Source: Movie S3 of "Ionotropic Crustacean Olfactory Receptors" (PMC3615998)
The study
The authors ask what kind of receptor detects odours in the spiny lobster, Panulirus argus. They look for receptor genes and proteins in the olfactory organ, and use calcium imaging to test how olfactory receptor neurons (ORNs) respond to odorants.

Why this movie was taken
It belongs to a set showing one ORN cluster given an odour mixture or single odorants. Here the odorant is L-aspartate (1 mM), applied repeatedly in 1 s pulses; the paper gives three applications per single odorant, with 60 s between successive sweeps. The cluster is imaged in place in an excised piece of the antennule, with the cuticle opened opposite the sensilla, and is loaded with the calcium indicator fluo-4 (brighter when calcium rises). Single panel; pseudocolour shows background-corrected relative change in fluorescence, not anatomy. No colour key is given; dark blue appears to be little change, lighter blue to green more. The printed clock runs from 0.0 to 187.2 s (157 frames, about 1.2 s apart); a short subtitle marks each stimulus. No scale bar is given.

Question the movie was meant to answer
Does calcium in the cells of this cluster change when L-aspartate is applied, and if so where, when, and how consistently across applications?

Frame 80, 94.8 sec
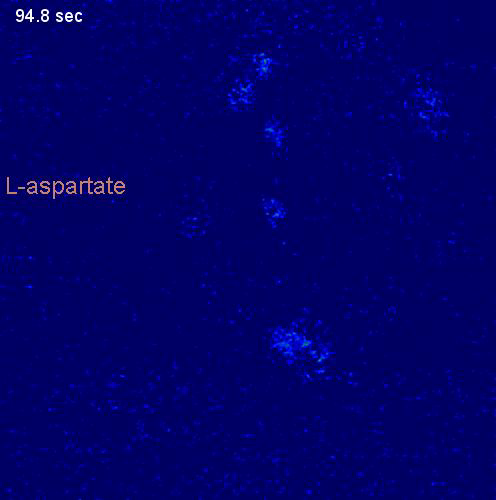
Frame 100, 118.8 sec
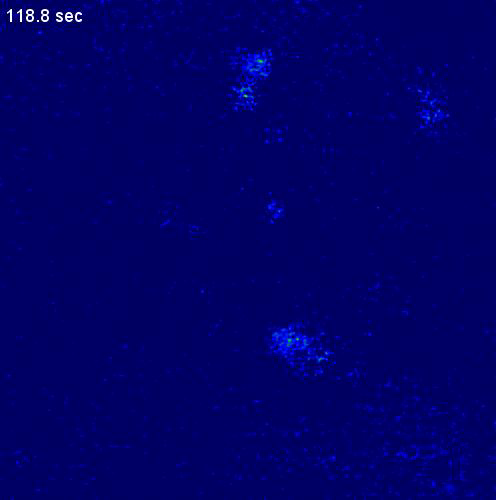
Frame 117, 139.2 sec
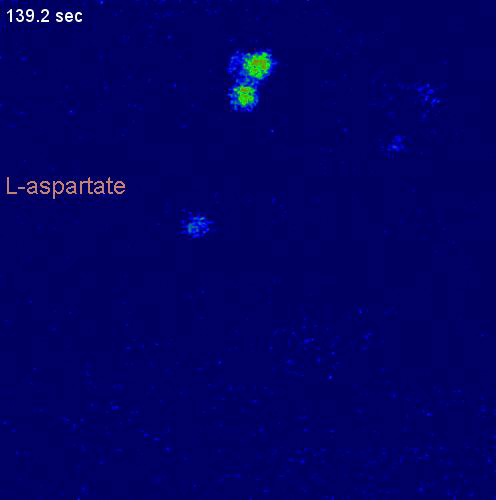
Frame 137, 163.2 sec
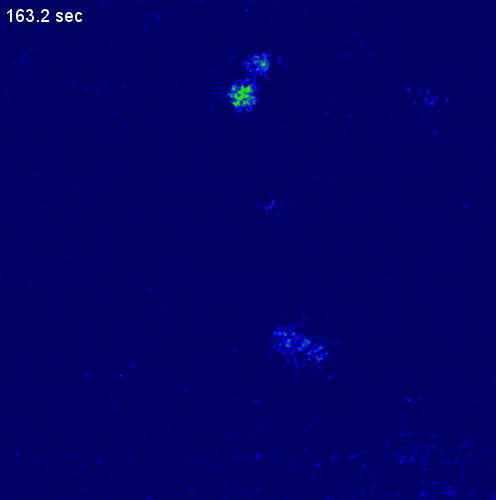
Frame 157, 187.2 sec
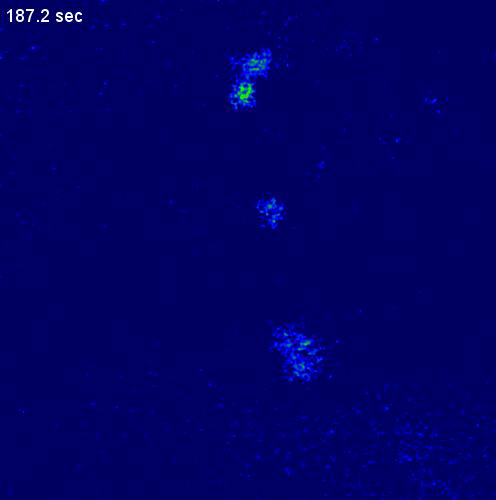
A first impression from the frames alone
A non-responding ORN joins the third response a few seconds after its touching neighbour. Seen: this cell has no shared rise at 12.0 or 72.0 s, fills from about 94 s, and surges from 135.6 s, about 3.6 s after its neighbour (132.0 s). Both reach the highest signals of the movie at 138.0-139.2 s and both are lower at 144.0 s. Inference: the cell's response to aspartate may depend on its prior active state, or excitation may pass between touching somata by extracellular potassium, ephaptic effects or electrical coupling. A chance spontaneous surge is a real alternative, because the cell refills unprompted from 152.4 s while its neighbour stays moderate, which argues against tight coupling.

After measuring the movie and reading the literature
One lobster smell cell surges beside its neighbour
A lobster olfactory-organ cell that stayed dark through two aspartate pulses flared about 4 seconds after its touching neighbour on the third, but it had already begun brightening over 30 seconds earlier, and it followed only 1 of the neighbour's 7 strong responses in three movies, so nothing shows that one cell excited the other.

The decisive tests, raw traces and repeated pulses with the cell silent and active, cannot be made on these files. What follows rests on one surge in one cell.

The cell, B, touches the strongest aspartate responder, A. Rebuilding intensity from the pseudocolour confirms the description. A responds at 12, 72 and 132 s. B is at the display floor in the first two responses, brightens from about 94 s, and jumps from 0.59 to 1.49 in frames 113-116, some 3.6 s after A's onset. That is about three times any other rise of B. It is not light from A, whose profile is near zero by 24 px, and the cells do not move.

Its meaning is much weaker. 'Non-responding' is not fully established: while silent, B's site is darker than background, below the clipped floor, so modest responses to pulses 1 and 2 could not be seen. B woke by itself long before pulse 3 and rose again unprompted at 152 s. In this movie 4 of 12 measured cell regions make rises of 0.5 or more outside the response windows.

Across three movies A, or A with cell 4, responds strongly seven times and B surges once. In the food-mixture movie A reaches 2.5 and B stays dark; in arginine the pair responds three times without a surge in B, although B's site is slightly above background in the first two. Two results lean the other way: the one surge came at the only strong response met while B was active, and the lagged correlation is 0.49, though it drops to 0.16-0.17 without the event. A smaller unprompted rise of A with B active drew no surge. In acetylcholine B climbs without locking to pulses and follows A no better than it follows a distant cell.

The paper does not report this. Fig. 6B has no aspartate trace. Fig. 6A shows a bright resting cell at B's position relative to A, but the map has no region there; whether it is a healthy ORN is unknown. The same group tested 1298 within-cluster pairs and found few, if any, correlated calcium changes, leaving potassium-mediated crosstalk open. Lobster bursting ORNs are known to answer an odour according to time since the last burst.

Seen: one real surge. Inferred: a spontaneous or phase-dependent surge of an independently active cell explains it best. Untested: any cause, including gated coupling. Interest is low.

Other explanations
1. B's own direct aspartate response, hidden by the floor in pulses 1-2 or dependent on active state (about 15%). For: timing; B below the floor earlier; 1 of 1 pulses met while active. Against: visible in 1 of 3 pulses; onset 3.6 s later than A and F (both frame 111).
2. Excitation passed from A (potassium, ephaptic, electrical): about 5%. For: contact, lag, 1 of 1 when B was active; detrended A-B correlation over frames 81-157 is 0.49 at lag 3. In the arginine movie B's site was slightly above background in pulse 1 (mean 0.049 against 0.019) and pulse 2 (0.024 against 0.004), which may be spill from A or residual activity (B's site was 0.34 at frame 3, before the pulse). Against: no surge in 6 of 7 strong A responses. The lag-3 correlation falls to 0.16-0.17 in frames 81-109 and 127-157. A's unprompted rise at frames 102-105 (0.36 to 0.88), with B active, is met by 0.42 to 0.50 in B, with only a slow climb after. B correlates with background flicker (0.46 after frame 125). In acetylcholine A-B at zero lag is 0.51 then 0.29, and the distant cell E correlates with B as much or more (0.49, 0.46).
3. Optical spill or tissue motion: below 3%.
4. Damaged, non-neuronal or calcium-loaded cell: a subset of the first explanation, not excluded. A very bright resting cell lies at B's offset from A in Fig. 6A, without a region in the map.
5. Slow focus change: could add to the 94 s brightening, not to a 3-frame surge with stable centroids.

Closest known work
Nearest: PMC3325939 (opened), same group, species and preparation. Spontaneous calcium oscillations of bursting ORNs; 1298 pairs within clusters show few, if any, correlated changes; one adjacent pair is attributed to optical overlap; potassium-mediated crosstalk is explicitly left open. Same: the question and its main answer. Left as new: only this one surge during an odour pulse, in one pair.
PMC4711578 (opened): lobster bursting ORNs answer an odour or not according to time since last burst. Same: answer depends on cell state. Differs: electrophysiology, repeated trials.
PMC7224200 (opened): restates phase-dependent responses, citing Bobkov and Ache 2007 (not opened).
PMC12991211 (opened): oscillating ORNs in juvenile lobsters.
PMC6451019 and PMC3805947 (abstracts only): ephaptic interaction of insect ORNs, inhibitory.

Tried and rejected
Three-component NMF of the pair mixed part of A into B's component, so ROI traces were used and overlap was checked by A's profile instead of full unmixing. Lag correlation over frames 81-157 peaks at lag 3 (0.49) but rests on the single event: 0.16-0.17 in the two windows outside it. Motion and spill were rejected. Identical coordinates for B fail in the acetylcholine movie, where the cluster is shifted; its match there is by relative position. A check crashed and was rerun as a check. No formal randomisation of surge timing was run.

